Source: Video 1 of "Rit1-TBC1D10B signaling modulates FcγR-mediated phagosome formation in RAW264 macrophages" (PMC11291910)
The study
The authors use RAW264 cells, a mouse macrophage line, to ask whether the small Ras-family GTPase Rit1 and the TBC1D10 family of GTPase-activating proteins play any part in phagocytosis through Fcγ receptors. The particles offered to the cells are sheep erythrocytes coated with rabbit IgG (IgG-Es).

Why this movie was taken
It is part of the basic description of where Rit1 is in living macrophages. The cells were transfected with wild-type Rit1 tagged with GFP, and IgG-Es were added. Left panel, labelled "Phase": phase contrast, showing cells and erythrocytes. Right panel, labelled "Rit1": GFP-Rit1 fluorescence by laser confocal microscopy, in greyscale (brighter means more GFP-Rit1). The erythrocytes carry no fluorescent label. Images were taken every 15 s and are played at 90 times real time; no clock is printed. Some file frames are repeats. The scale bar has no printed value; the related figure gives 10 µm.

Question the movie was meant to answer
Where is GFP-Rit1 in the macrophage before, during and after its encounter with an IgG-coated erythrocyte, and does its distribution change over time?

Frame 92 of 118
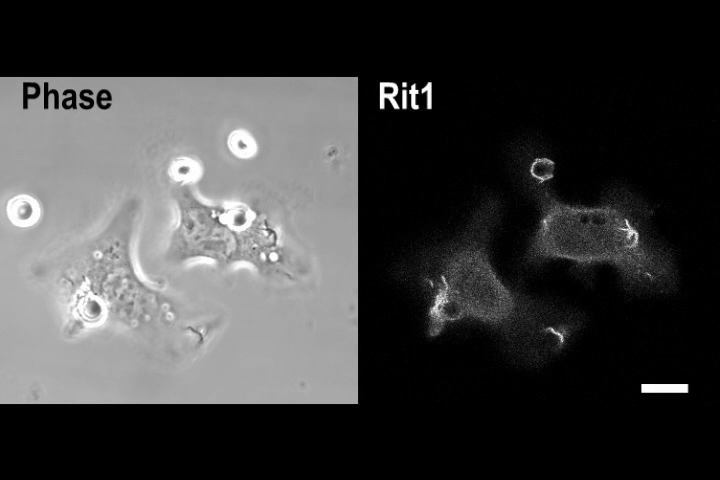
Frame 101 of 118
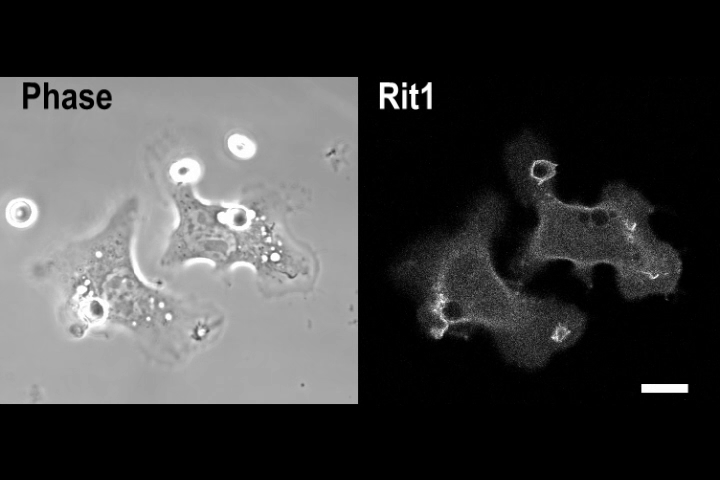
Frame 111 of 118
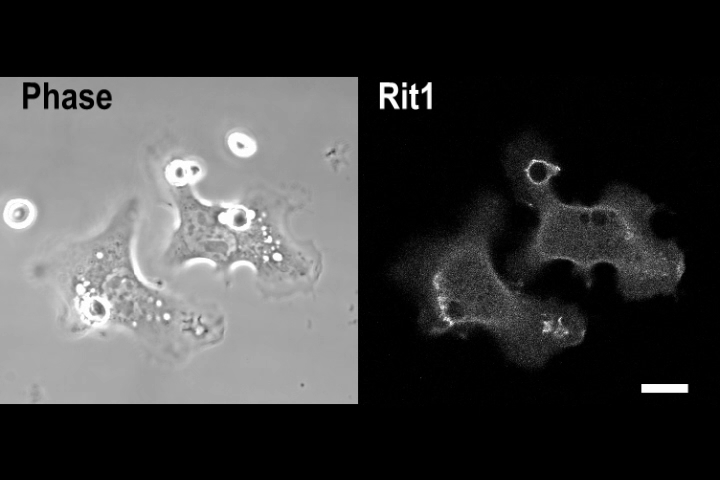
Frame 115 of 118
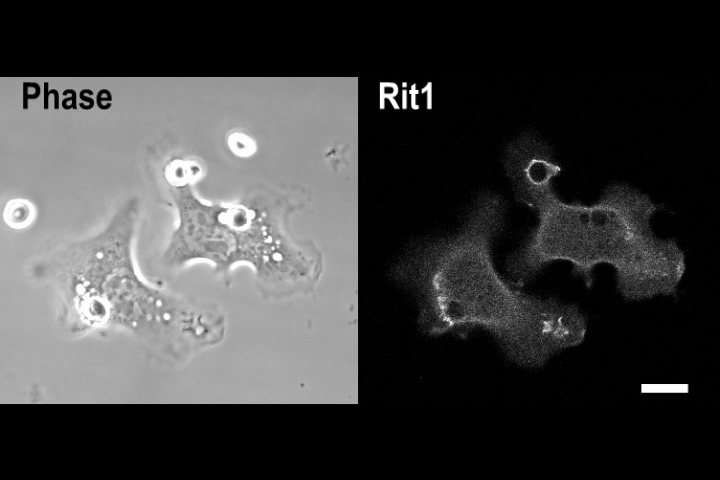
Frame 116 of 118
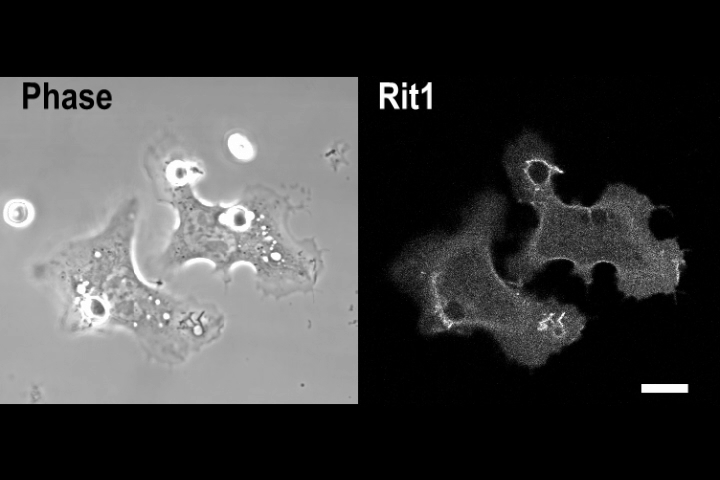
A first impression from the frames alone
Cup appears to pinch its erythrocyte into two lobes. Seen: one phase-bright oval becomes two unequal lobes, Rit1-bearing membrane crosses between them, and a Rit1-bright spur lengthens beside the smaller lobe. In the last step the smaller lobe dims and the ring looks unbroken. Known: macrophages can constrict antibody-coated targets, sometimes into dumbbells. Inference: a contracting rim may be squeezing or biting the cell (trogocytosis-like), perhaps because a narrow extension supplies little membrane for closure.

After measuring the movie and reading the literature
Closing cup's membrane flap resembles a pinched lobe
In one filmed red blood cell, what looks like pinching in two is more probably a Rit1-rich fold of the macrophage closing over the cell's exposed end, though a small pinched-off tip, already described by others, cannot be excluded.

This concerns one erythrocyte, seen in four distinct images over 45 s. The tests that would decide it, a labelled erythrocyte in 3D filmed for longer, cannot be run on this file.

On the upper macrophage's thin extension, an IgG-coated erythrocyte sits in a Rit1-bright cup. By frame 87 the cup is a C open to the right and the cell protrudes through it. The outline lengthens from 28 to 35 px, about 6.1 to 7.6 µm, and phase extends 8-10 px beyond Rit1, against 5 px earlier on the same target. So a modest protrusion, near 1 µm, is real. From frame 106 the outline becomes two-part, a Rit1 spur grows to the right, and the ring closes on that side.

The first reader took the smaller part for a pinched erythrocyte lobe. After registering the panels on ruffles of the other macrophage, the lobe's dark centre proves to be filled with Rit1: 123 and 131 at frames 111 and 116, against 15 and 30 in the erythrocyte's own centre. The ranges do not overlap at any of 18 offsets. Frame 106 is too small to judge. Ruffles in this movie look the same, phase-dark where Rit1 is bright, in 14 of 14 images, and 45 of 58 dark spots on that lamella carry Rit1. I therefore favour ordinary cup closure, with a ruffling rim folding over the exposed end, at about 60%.

Several measurements weaken this. A bright, GFP-poor area of 62-77 px remains beside the flap, larger than any ruffle halo measured away from erythrocytes (39 px). Erythrocyte halo may supply the rest, but so may a squeezed tip; I give pinching 28%. A waist is unmeasurable on the lower side. Ruffle registration is weaker in late images, and a focus shift is likely because lamella brightness rises in both macrophages. The flap signature is measurable in 2 of 7 Video 3 images and 0 of 8 in Video 2. No pinched single erythrocyte was seen in either movie; the Video 3 dumbbell is two cells.

The paper's Fig 2 shows this erythrocyte at 6 min, outside the box and without comment; the text and review-history passages found are silent, and Figs 3, 6, 9 and 10 show nothing described as pinching. Real pinching would not be new: PMC7948798 reports tips of squeezed IgG-coated erythrocytes frequently pinched off during cup closure, and PMC8585483 shows dumbbell constriction of beads.

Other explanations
1. Squeezing with a pinched-off or residual tip (the reader's view), about 28%. For: real protrusion from a C-shaped cup; Rit1 membrane then spans the former opening; a GFP-poor bright remnant larger than ruffle halo persists; PMC7948798 reports tip pinching. Against: Rit1 fills the lobe's dark centre, no two-sided waist demonstrated, no fragment seen to separate, and the movie ends. A flap over a real tip would combine this with the best explanation.
2. Tilt of the biconcave cell plus a focus shift as the main cause, about 9%. For: lamella signal changes in both cells at 101 and 116. Against: the unbound erythrocyte nearby stays one oval (513-643 px from frame 82 on), and focus does not make a Rit1-filled spur. It probably adds to the apparent ring growth.
3. A second erythrocyte or debris joining, about 3%. For: two cells make a dumbbell in Video 3. Against: no arriving body in the 15-s images.
4. Compression or repeated frames: rejected; Fig 2 at 6 min shows the same shape.

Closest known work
PMC7948798 (opened at keyword passages), the nearest: live 3D imaging of macrophages eating IgG-coated human erythrocytes; the tip of the squeezed cell was frequently pinched off during cup closure, and cups can arise from filopodia. Same: Fc-receptor cup, IgG-erythrocyte, narrow contact site. Differs: human erythrocytes, peritoneal macrophages, labelled target in 3D, no Rit1. Left as new: at most Rit1 on the pinching membrane.
PMC8585483 (opened at keyword passages): RAW macrophages constrict IgG-coated soft beads into dumbbells, with attempted partial eating and 'popping'; cites earlier work on erythrocytes. Differs: beads, actin and myosin probes.
PMC8191298 (opened): commentary on PMC7948798.
PMC12716991 (keyword search matched only references; abstract opening): target tension sets trogocytosis versus phagocytosis.
PMC3022012 (abstract opening only): RAW264.7 trogocytosis of antibody-coated B cells.

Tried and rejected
First overlay used the panel width (358 px); ruffle correlation gave about 361, 1, so I redid it and tested 18 offsets. A whole-field test at 358 px without local background showed no phase contrast at Rit1; after registration and background subtraction it was clear. My first claim that Videos 2 and 3 both show such flaps was by eye; measured, Video 2 fails (0 of 8; a projection over overlapping erythrocytes, so a weak test) and Video 3 passes in 2 of 7. My first protrusion figure (7-9 px beyond Rit1) ignored a 5 px excess present on the closed ring. Ring-lumen area failed in many frames and is not used as evidence. Outline solidity fell only at 116 (0.849) and is not specific to a waist. One segmentation run crashed.

